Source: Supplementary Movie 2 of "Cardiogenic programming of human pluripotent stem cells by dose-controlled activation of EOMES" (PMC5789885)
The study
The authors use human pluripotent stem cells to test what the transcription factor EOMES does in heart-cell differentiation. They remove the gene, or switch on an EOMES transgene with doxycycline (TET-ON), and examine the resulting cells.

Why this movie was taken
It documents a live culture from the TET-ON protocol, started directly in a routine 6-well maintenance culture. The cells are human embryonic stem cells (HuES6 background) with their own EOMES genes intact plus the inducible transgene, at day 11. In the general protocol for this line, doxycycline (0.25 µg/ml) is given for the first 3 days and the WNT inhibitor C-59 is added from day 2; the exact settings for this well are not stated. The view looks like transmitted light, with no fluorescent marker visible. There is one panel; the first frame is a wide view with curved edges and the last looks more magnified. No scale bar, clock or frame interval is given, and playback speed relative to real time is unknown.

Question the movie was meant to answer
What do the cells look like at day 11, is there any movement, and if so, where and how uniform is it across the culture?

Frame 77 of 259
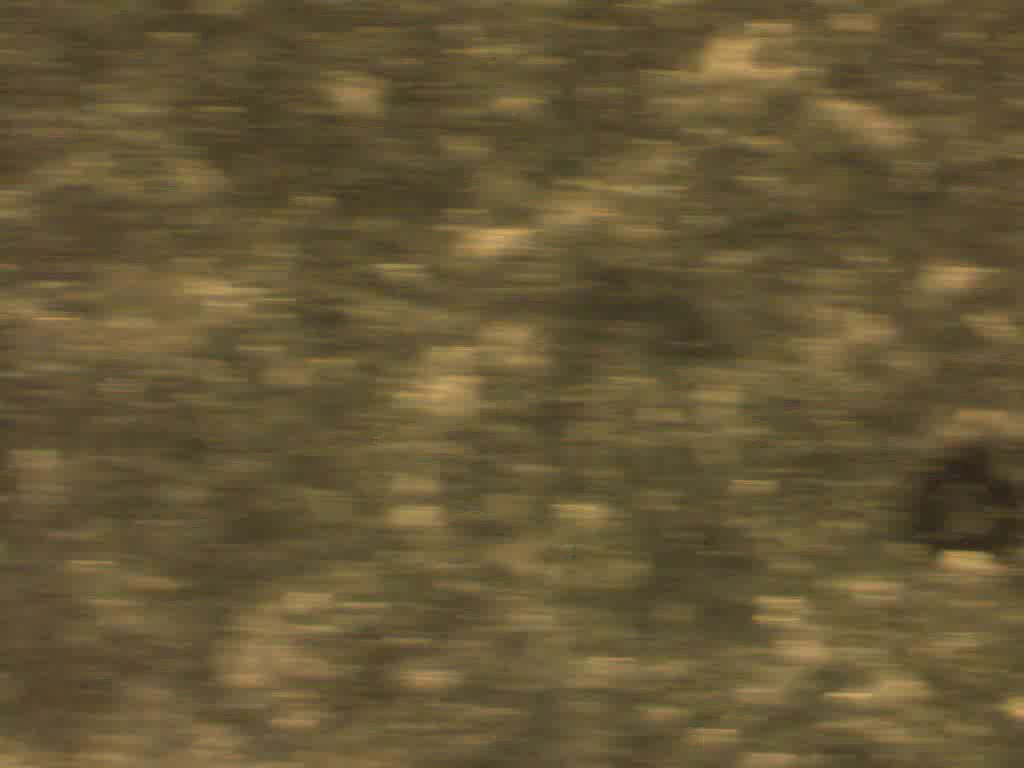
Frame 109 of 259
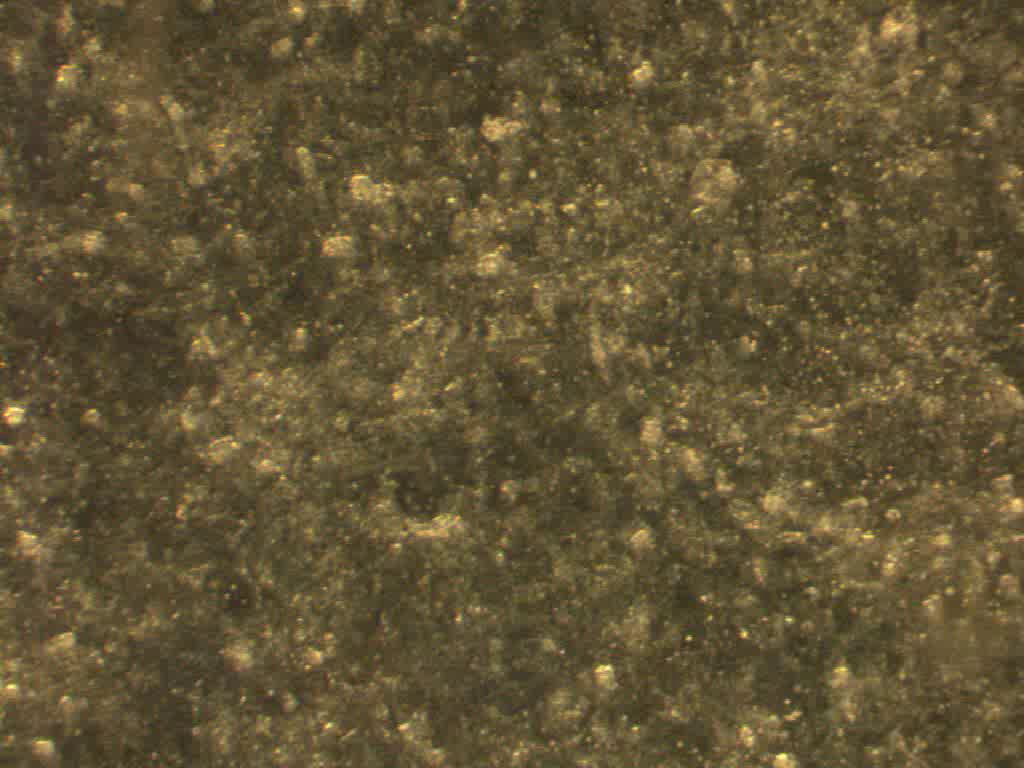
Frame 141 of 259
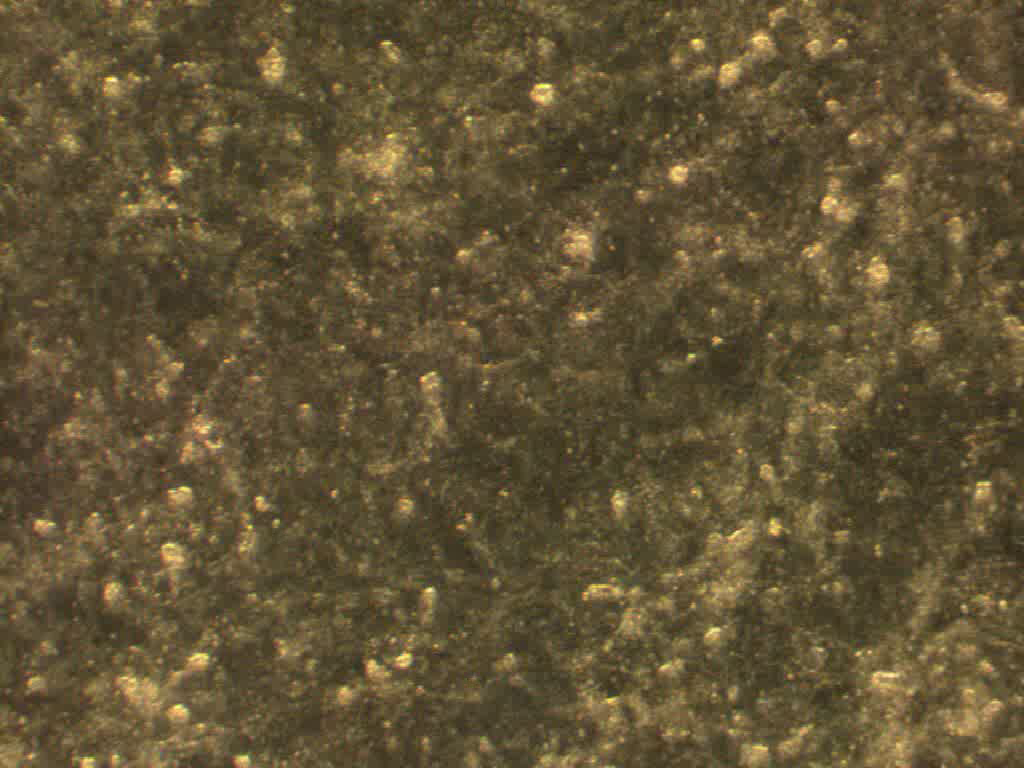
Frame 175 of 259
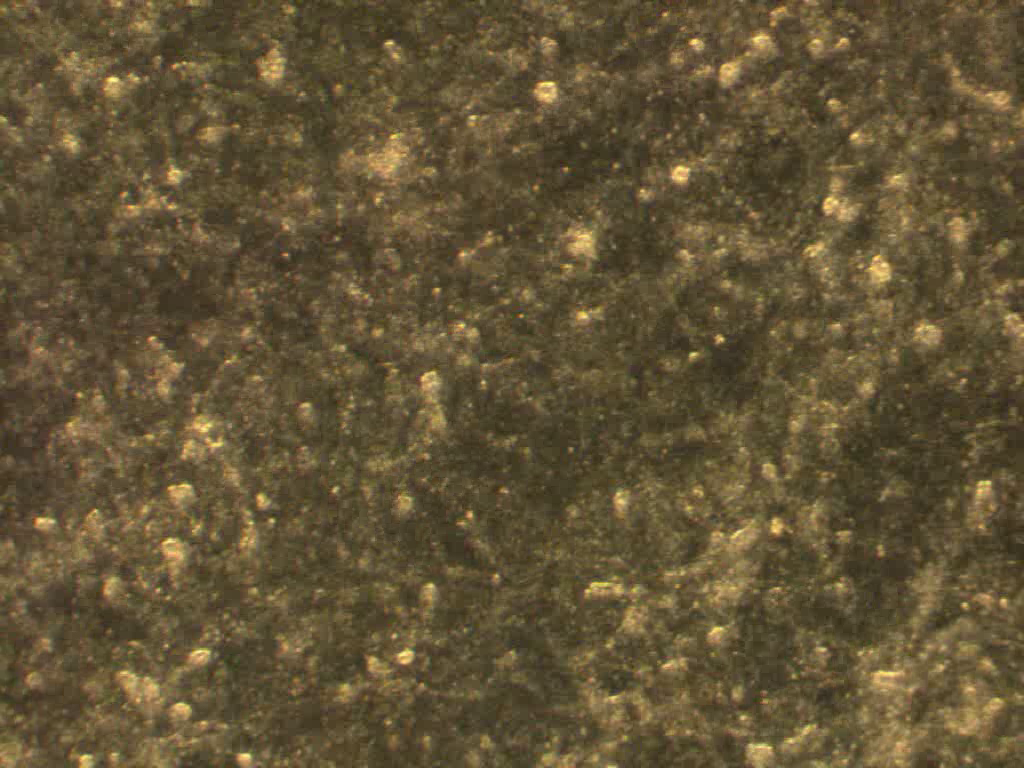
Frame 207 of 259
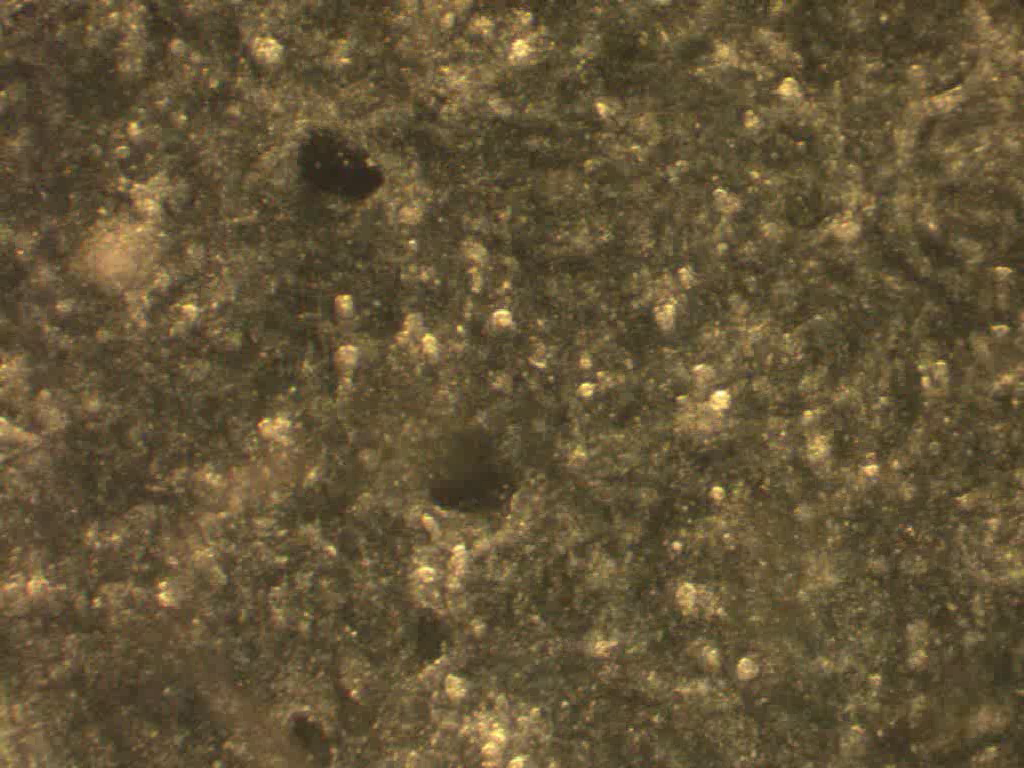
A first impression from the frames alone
Successive contraction waves lie only about one field width apart, which suggests very slow conduction. Seen, using note measurements: fronts move about 4 refractile-body diameters per frame and repeat every 14 to 15 frames in the first field; they move 4 to 5 diameters per frame and repeat every 16 to 18 frames in the last. Speed times period gives a spacing of roughly 55 to 60 and 65 to 90 body diameters, and the unknown frame interval cancels out. Inference: the opening zoom links the whole well to the steady view. I estimate about eightfold enlargement from landmark spacings, so a nominal 35 mm well gives a steady view of a few millimetres and a wave spacing of similar size. Established in general terms: human stem-cell cardiomyocyte sheets beating spontaneously near once per second usually conduct at centimetres per second, so their wavelength is centimetres. A millimetre-scale spacing would mean poor coupling or low excitability at day 11, and several waves could coexist in one well. Short wavelength also favours re-entry. Limits: the scale is rough, and contraction fronts may not follow excitation exactly.

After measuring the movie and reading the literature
Slow contraction waves in one heart-cell dish
In one dish of 11-day-old human stem-cell-derived heart cells, beats cross the sheet as ripples, and at three of the four places filmed the ripples were only about 2 to 3 millimetres apart if the dish is a standard size, which suggests unusually slow spread.

In this single day-11 well the sheet beats in travelling waves. At three of the four places where the camera rests, local shortening arrives in order across the view. I timed peak shortening in 48 tiles per field and compared plane-wave order with shuffled tiles. The first field is the clearest, coherence about 0.8 against a shuffled limit of about 0.44, with fronts 655 pixels apart in a 1024-pixel view; the second gives 1020-1050 and the last 608-686, the last more weakly. Hand-read kymographs give about 660 (slow end 390), 880 and 780. The other field is irregular and its spacing is longer, 1660-2059 pixels under an assumed period. It counts against a uniform pattern.

An earlier phase-gradient estimate looked like independent support but is not: shuffled frames give similar spacings in three of four fields, so I withdraw it.

The reader's argument that spacing needs no clock is sound. The scale needed correcting: the zoom is tenfold. If the curved rim is a standard 6-well, the view is about 3 mm wide and the three spacings are about 2-3 mm. Periods are firm only in the last field (17 frames, r=0.85); the first has one recurrence and the second a weak one.

Other movies help only partly. Movie 1, a different well at day 14, shows curved short-wave bands, but their spacing depends on smoothing and their rotation test was unstable. Movie 3, replated cells of another line at unknown scale, beats closer to together.

The cause is untested. No voltage, calcium, connexin or sodium-current data exist for this well. At an assumed 1.4 Hz, taken from older replated cells, the waves would move at 3-4 mm/s, against about 35 mm/s at day 18 in an array study. Immaturity, weak coupling, non-myocytes, cooling or wave crowding during re-entry are all open; re-entry rings already give spacings of about 6-8 mm (my arithmetic). Nothing implicates EOMES: SCN5A transcript is like the standard protocol's, and there is no standard-protocol movie.

The paper's passages and figures on these cells, including Supp. Figs 2 and 3, report no propagation. Slow conduction in young cardiac sheets is known; what remains new is a 2-3 mm spacing in one un-replated well, not found in limited searches. The waves are confirmed; low excitability or coupling is plausible and unproven.

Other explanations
1) Patches beating with separate rhythms or phase offsets (15%): fits field c and the different periods between fields; against, ordered arrival across most of a and b. 2) Wrong scale (10%): rim partial, well size nominal; zoom itself measured two ways. A twofold error would still leave about 4-6 mm. 3) Passive pulling or uneven contraction delay (6%): neighbours being dragged affects tile times; no electrical test. 4) Camera, codec, dropped frames or aliasing (4%): rigid shift removed; 14-20 samples per beat; smooth zoom and panning argue against sparse time-lapse but do not give a clock; regular sixth-frame jumps in zoom suggest dropped frames, adding timing jitter of about one frame. 5) Re-entry as driver: compatible with the main account, NOT shown. Winding numbers were unstable across radii, centres and halves in movie 1, and scattered in field d.

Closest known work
Nearest opened: PMC5339708, hESC-CM sheets on arrays, about 35 mm/s at day 18 rising to 120 mm/s at day 28. Same: conduction slow when young. Different: electrical, clocked, older, faster. PMC7070090: hiPSC-CM rings with spontaneous re-entrant waves at about 2 cm/s and 2.4-3.3 Hz, about 6-8 mm apart by my arithmetic; only about 2-4 fold longer than here, in a 3D ring. PMC8387439: NaV1.5-null monolayers 21-27 mm/s vs 88-130 mm/s control. PMC6004038: HL1-6 mouse line, about 41 mm/s, microscopic re-entry. PMC7511828, PMC5715012: search hits only. Left as new: a 2-3 mm contraction-wave spacing in an un-replated differentiation well at day 11, in one well.

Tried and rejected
Phase-gradient spacing: not distinguishable from shuffled frames in b, c and d, withdrawn. Split-half phase test: in field d a wrong period (13.5, 0.92) scored above the right one (0.90), and shuffled maximum was 0.83; in movie 1 shuffled maximum 0.67 against 0.78; not used as proof. Raw frame differences: codec-like spikes. Harmonic period search: flat for a, at the search edge for c and for displacement in b. Feature-based zoom registration failed on import. Winding-number rotor test: unstable. All-point rim fit: 19 px residual.

